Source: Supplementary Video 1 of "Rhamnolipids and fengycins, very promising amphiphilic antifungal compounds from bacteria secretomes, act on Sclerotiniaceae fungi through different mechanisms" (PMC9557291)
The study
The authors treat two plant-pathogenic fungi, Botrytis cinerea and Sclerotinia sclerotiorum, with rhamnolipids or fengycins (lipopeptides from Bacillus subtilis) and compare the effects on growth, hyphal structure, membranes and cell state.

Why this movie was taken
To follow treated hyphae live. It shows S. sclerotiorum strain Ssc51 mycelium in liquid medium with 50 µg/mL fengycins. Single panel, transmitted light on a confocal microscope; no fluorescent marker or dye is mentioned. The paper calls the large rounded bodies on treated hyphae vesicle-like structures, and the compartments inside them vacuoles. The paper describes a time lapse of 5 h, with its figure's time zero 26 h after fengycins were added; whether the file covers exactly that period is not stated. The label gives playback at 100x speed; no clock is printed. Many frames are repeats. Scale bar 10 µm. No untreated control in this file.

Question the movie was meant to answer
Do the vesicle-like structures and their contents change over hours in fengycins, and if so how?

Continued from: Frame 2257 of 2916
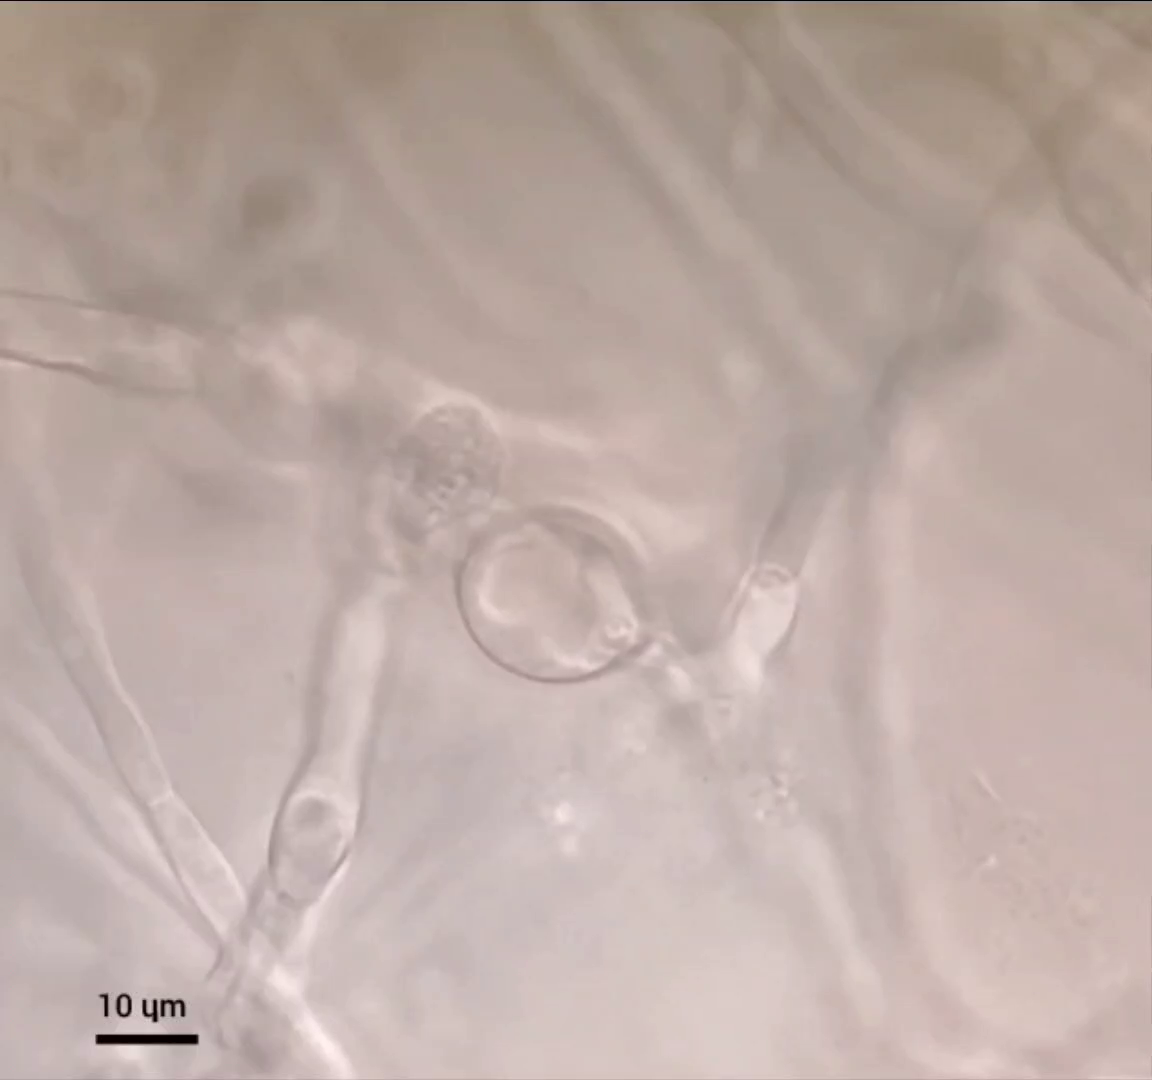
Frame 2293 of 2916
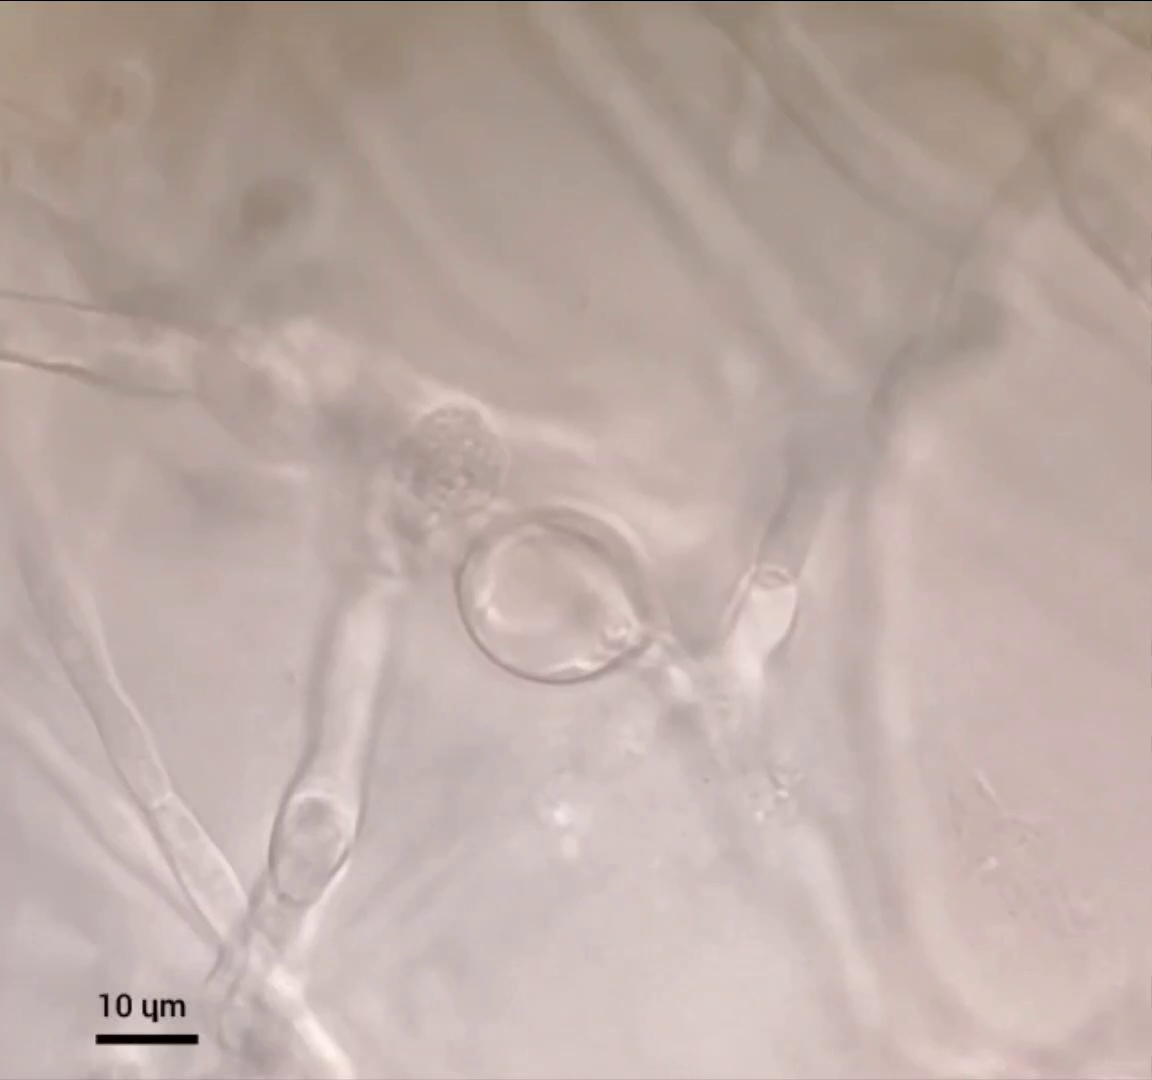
The large vesicle-like structure's vacuoles finish merging and the new compartment rounds out. Over probably about two minutes, the strip that still separated the broad clear space from the granule pocket fades stepwise, and its foot slides along the lower wall until it lies flat against it. This leaves a single vacuole that tapers into the pointed end and nearly follows the outer wall. Such sliding is what the leftover edge of two joined membranes would do as it relaxes into one surface, and it happens while the outer wall, the granules and the neighbouring hyphae hold still.

Fusion would leave the remaining cytoplasm as a thin peripheral layer, consistent with the narrow refractile sliver along the wall beside the granules. In yeast, vacuoles tend to swell and fuse in hypotonic conditions and to fragment in hypertonic ones (PMC9282455), so water uptake is one possible trigger here, and membrane disturbance by fengycins another. The structure's size and taut outline do not change, so its contents are probably rearranging without visible net water gain or leakage. The expelled mass and the supporting hypha's vacuole show no lasting change.

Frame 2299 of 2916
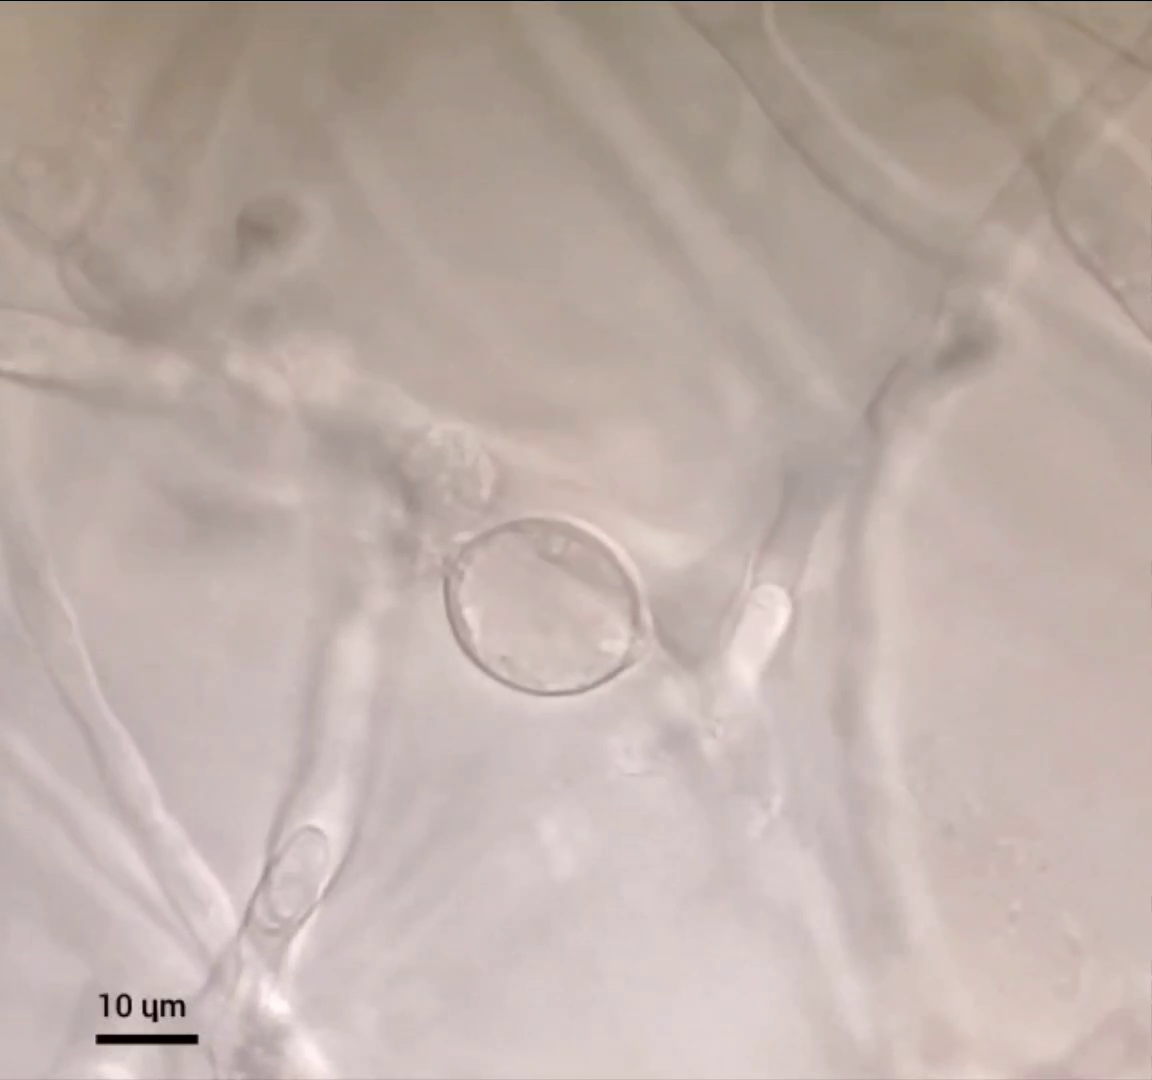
The large vesicle-like structure remains intact, with a taut, rounded outline that suggests its wall still contains pressure. Its interior now reads as one broad clear space with granules scattered along the edge, as expected if a merged vacuole has pressed the cytoplasm into a thin peripheral layer. The missing partition modestly supports the fusion proposed in the last note, although an oblique edge on one side could be a remaining boundary or a hypha behind.

The change is too abrupt to time as biology: the whole mycelium shifts and changes focus in a single step, probably a refocus or a gap in recording. The structure's rounder form, its 1–2 µm greater width and the lower hypha's narrower-looking vacuole therefore cannot be read as swelling or shrinkage, nor the scattered granules as movement. The expelled mass blurs and partly returns to view, so it has not dispersed.

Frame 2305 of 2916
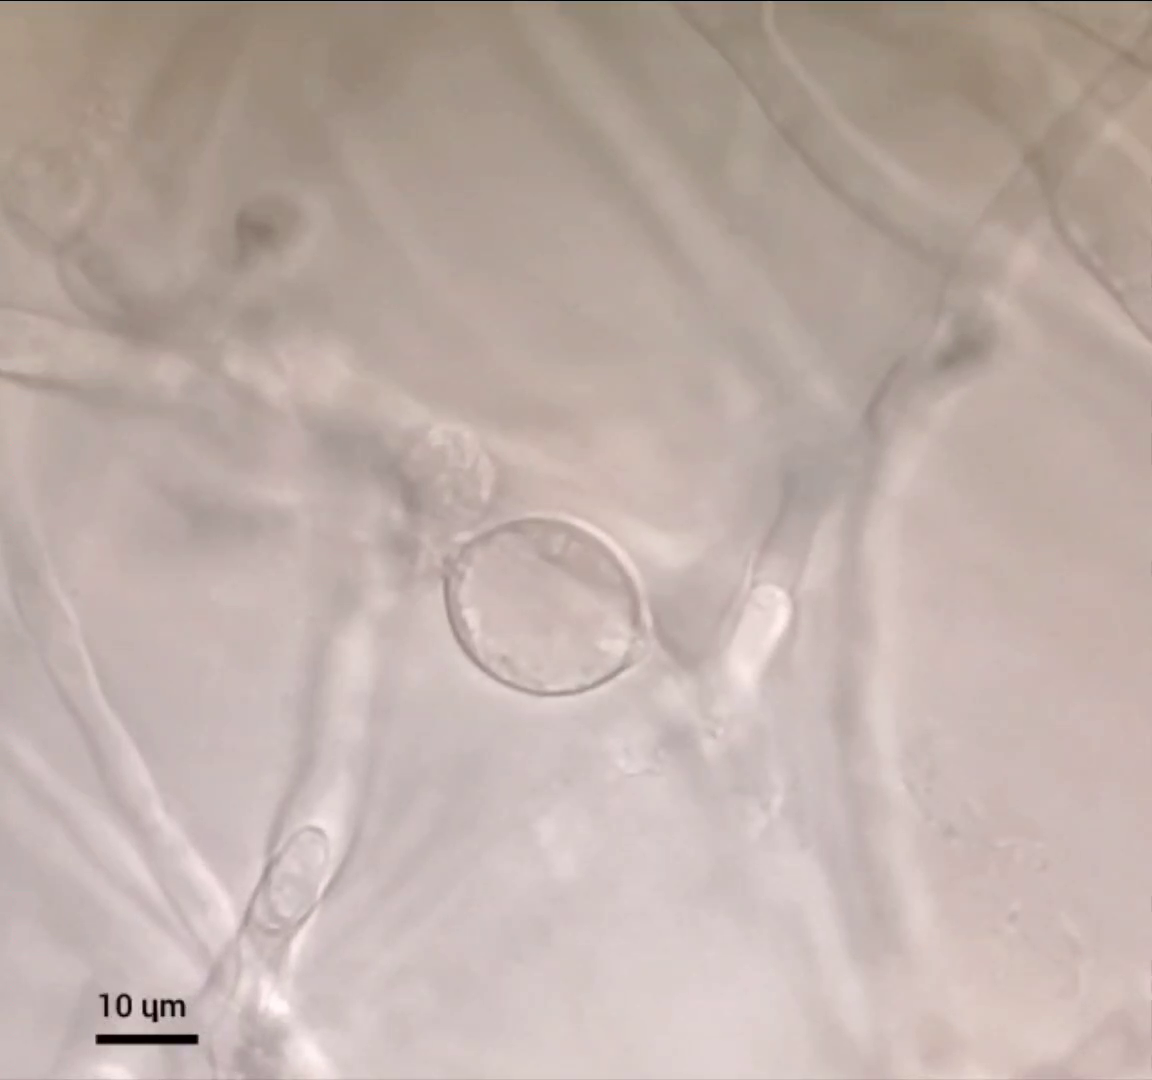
The large vesicle-like structure does not visibly change over this short step, probably about 20 seconds of real time. Its wall stays taut and its width holds, so the apparent enlargement at the refocus was not the start of continuing swelling. The granules keep their places around the edge of the broad clear space, as they would if held in a thin peripheral layer of cytoplasm. That still fits a merged vacuole, but the oblique edge across one side also persists, so a remaining partition or a hypha behind is not excluded.

The rounded mass next to it, probably the expelled cytoplasm, shows a clearer outline and coarse internal texture. Nearby debris sharpens too, so this is settling focus and not renewed compaction. Its persistence beside the intact structure supports cohesive, gelled contents. The lower hypha keeps its oval vacuole and internal boundaries, giving no sign of leakage there.

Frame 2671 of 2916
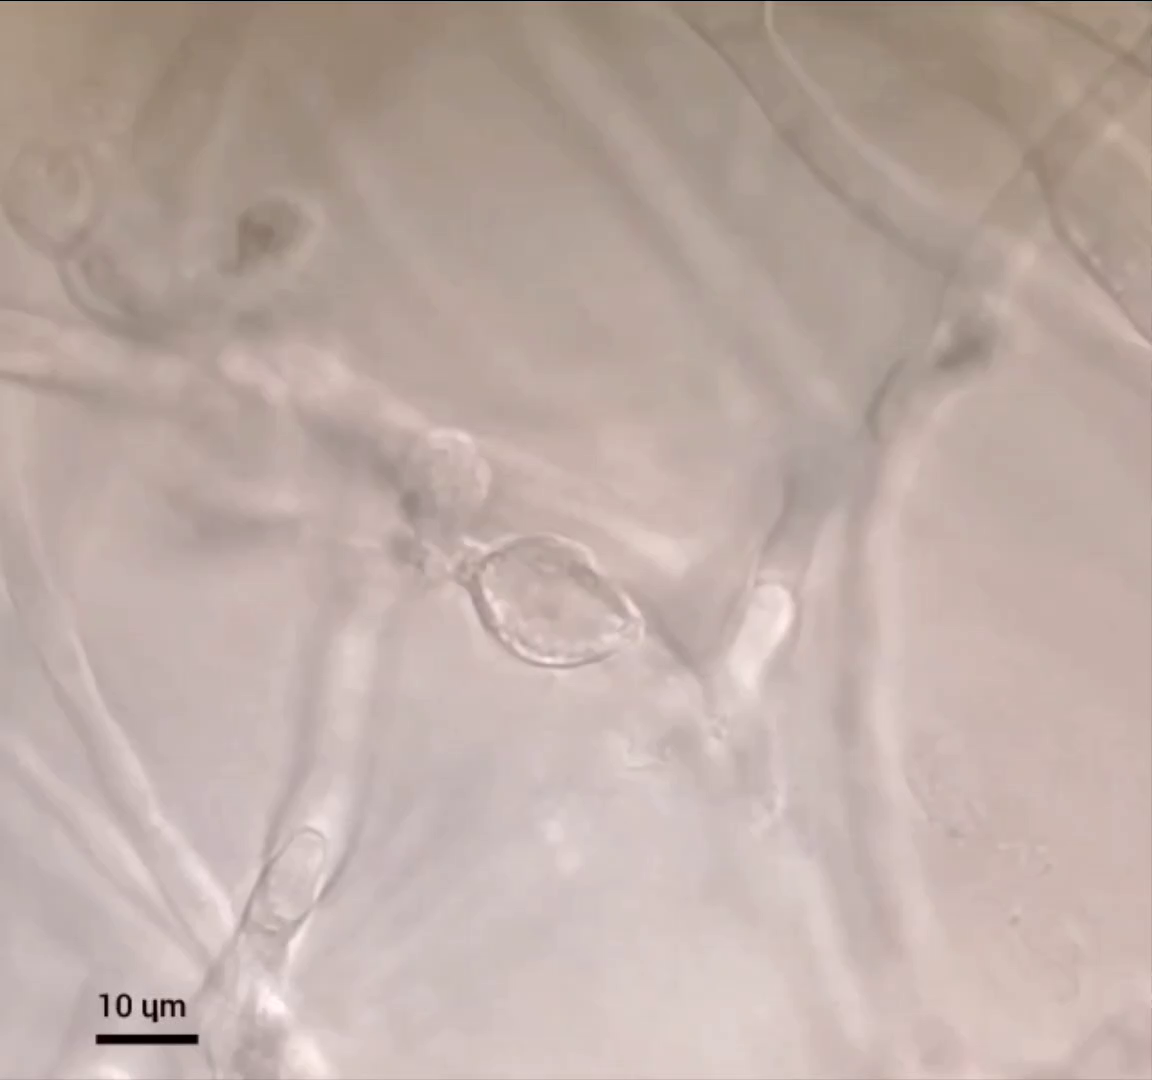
The large vesicle-like structure loses turgor and deflates. It holds its taut shape for roughly the first ten minutes, then shrinks over probably several minutes, from about 20 by 18 µm to 16 by 13 µm, losing nearly half its projected area, and slows as it becomes lemon-shaped with an uneven upper edge. Neighbouring hyphae keep their size, so focus cannot explain this.

Unlike the granular body, it expels no visible mass. Water and small solutes probably escape from its vacuole through a leaking membrane, a small wall breach or a connected hypha. The outline shrinks with the contents, as an elastically stretched wall would when pressure falls, and no membrane pulls far away inside a full-sized wall, as in typical plasmolysis. A bright band about 1 µm wide does open along the lower side between outline and granules, which could be a relaxed, thicker wall, a slight retraction of the cell inside it, or an optical fringe. Fengycins form ion channels in model membranes resembling those of fungi (PMC6831686), so permeabilisation is plausible but unproven.

The structure narrows across more than it shortens. The end beside the burst remnant draws out into a short neck with small rounded bodies, opposite the pointed end, so it probably was held at both ends; the neck is one possible leak site. The granules crowd together as the peripheral layer contracts. The oblique edge shortens and shifts with the structure, making my "hypha behind" reading less likely. The expelled mass and lower hypha's vacuole largely persist, so this second failure is also local.

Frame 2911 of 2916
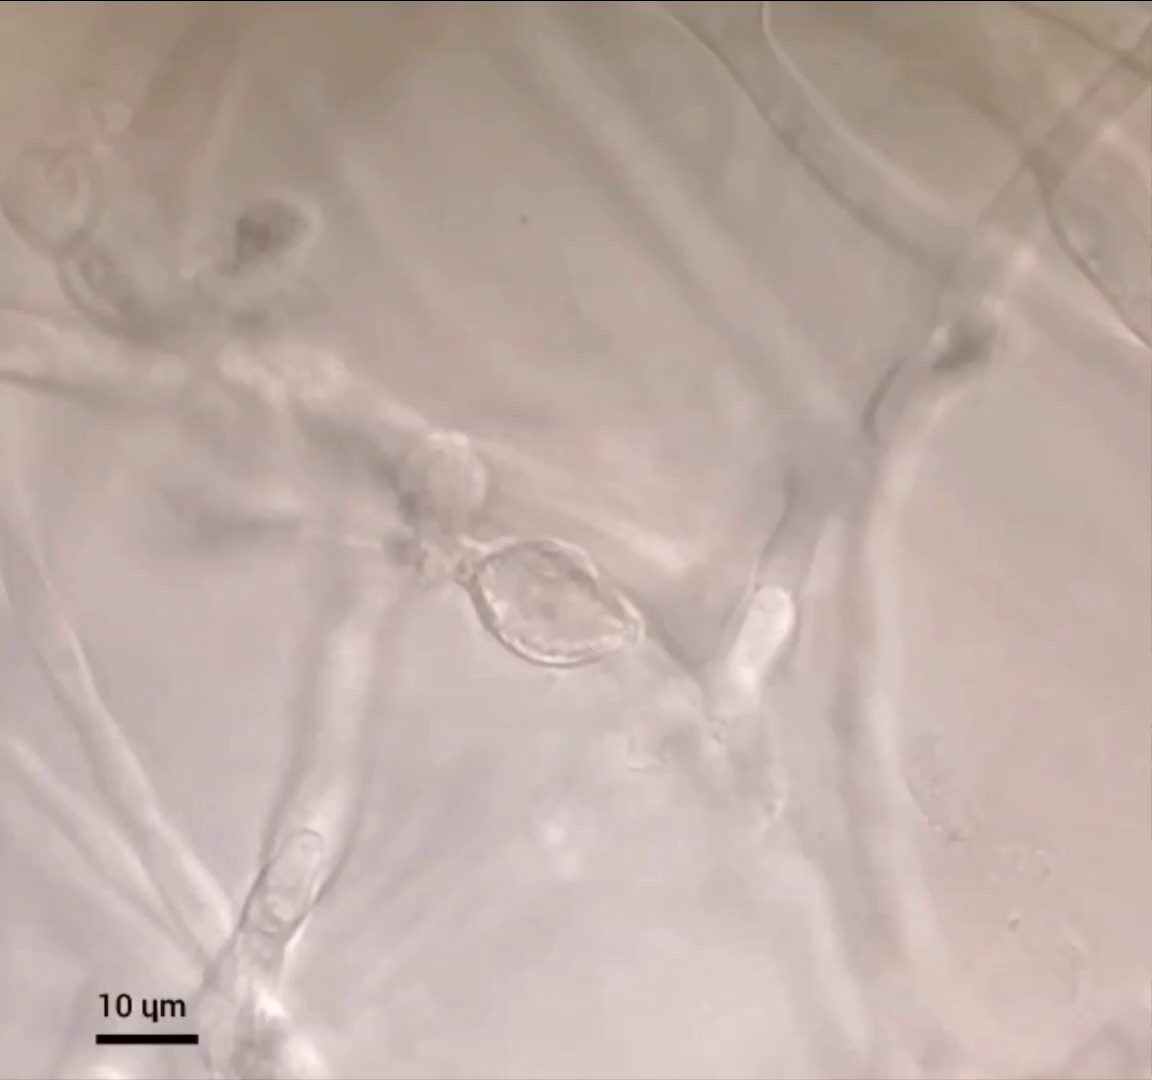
The deflated vesicle-like structure has settled into a new low-turgor state. For probably another quarter of an hour it stays close to 16 by 13 µm, lemon-shaped with an uneven upper edge, so most of the shrinkage was over by the last note. It neither reinflates, as a cell that had resealed its membrane and regained solutes might, nor collapses flat. The relaxed wall probably holds this shape around remaining contents. Its lining looks slightly coarser and the interior more granular, as expected if cytoplasm is condensing, though focus also varies.

In the lower hypha, the oval vacuole ends narrower, with a rounded compartment more distinct below it. Shrinkage or rearrangement is possible, but a small tilt could do the same, and the hypha around it keeps its width. The expelled mass persists and no tip advances. By the end, two swollen bodies have failed differently, one by bursting and one by deflating. Without an untreated control, fengycins remain the probable cause.

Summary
*Sclerotinia* hyphae keep their tubular shape by balancing turgor against a wall whose growth is normally focused at the tip. In fengycins, some compartments are already swollen and vacuolated at the start, yet hold almost steady. Times below assume 30 frames per second at 100x, without recording gaps, giving about 2.7 h in total; the view jumps at five points, so pauses are possible.

At about 65 min (frames 1166–1171), the granular body bursts in probably less than 20 seconds, most likely through wall failure under turgor. Its expelled contents stay together and compact from about 14 to 12 µm by 84 min, and to about 10 µm by 2.1 h. The adjoining hypha remains full, probably sealed by a septum.

The large structure's inner compartments very probably merge at about 2.1 h (opening at frames 2246–2256 and complete by 2293). After a refocus, it stays taut for roughly ten minutes, then deflates over several minutes (mainly frames 2500–2610), probably losing water and solutes. It stays deflated to the end. No tip visibly grows, though these frames alone cannot prove the mycelium is dying.

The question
The movie answers it partly. The structures and their contents do change, in steps separated by long quiet periods. Frames 1–1166 show little change; the large structure's outline widens by only a few percent before its vacuoles merge, too little to separate from focus. The burst (1166–1171) and the compaction that starts at once are clear, as is the large structure's deflation, which persists at 2911. Vacuole fusion (2246–2293) is likely, because the change is confined to the inside of the structure while its wall and neighbours hold still. No membrane is labelled, however, and the view shifts soon afterwards.

The file does not show how the structures first formed. It follows only two in detail, has no untreated control, and probably covers less than 5 h. It therefore cannot prove that fengycins caused these changes or establish membrane rupture or death.

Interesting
First, the burst body's contents compact and do not disperse. They could be gelling cytoplasm or a leaking, membrane-bound protoplast. Compaction is well supported, its cause is not. Membrane and protein-aggregation dyes, with propidium iodide, could separate these.

Second, the large structure's outline shrinks with its contents. Its projected area halves, a loss of roughly 60% of its volume if rotationally symmetric, and it draws out a neck beside the burst remnant. This could mean an unusually stretchable wall, or little wall at all. Shrinkage is near certain, the mechanics are a guess. Calcofluor white with a membrane dye, osmotic shifts and volumetric imaging would test it.

Third, vacuole merging appears to precede deflation by some ten to twenty minutes, or longer if the recording paused at the refocus between them. Vacuolar membrane failure might start the leak, or both could follow osmotic stress. My confidence in a causal link is low, from one case. A vacuolar lumen dye plus a plasma-membrane permeability dye, in many treated and untreated cells, would show the order of events.

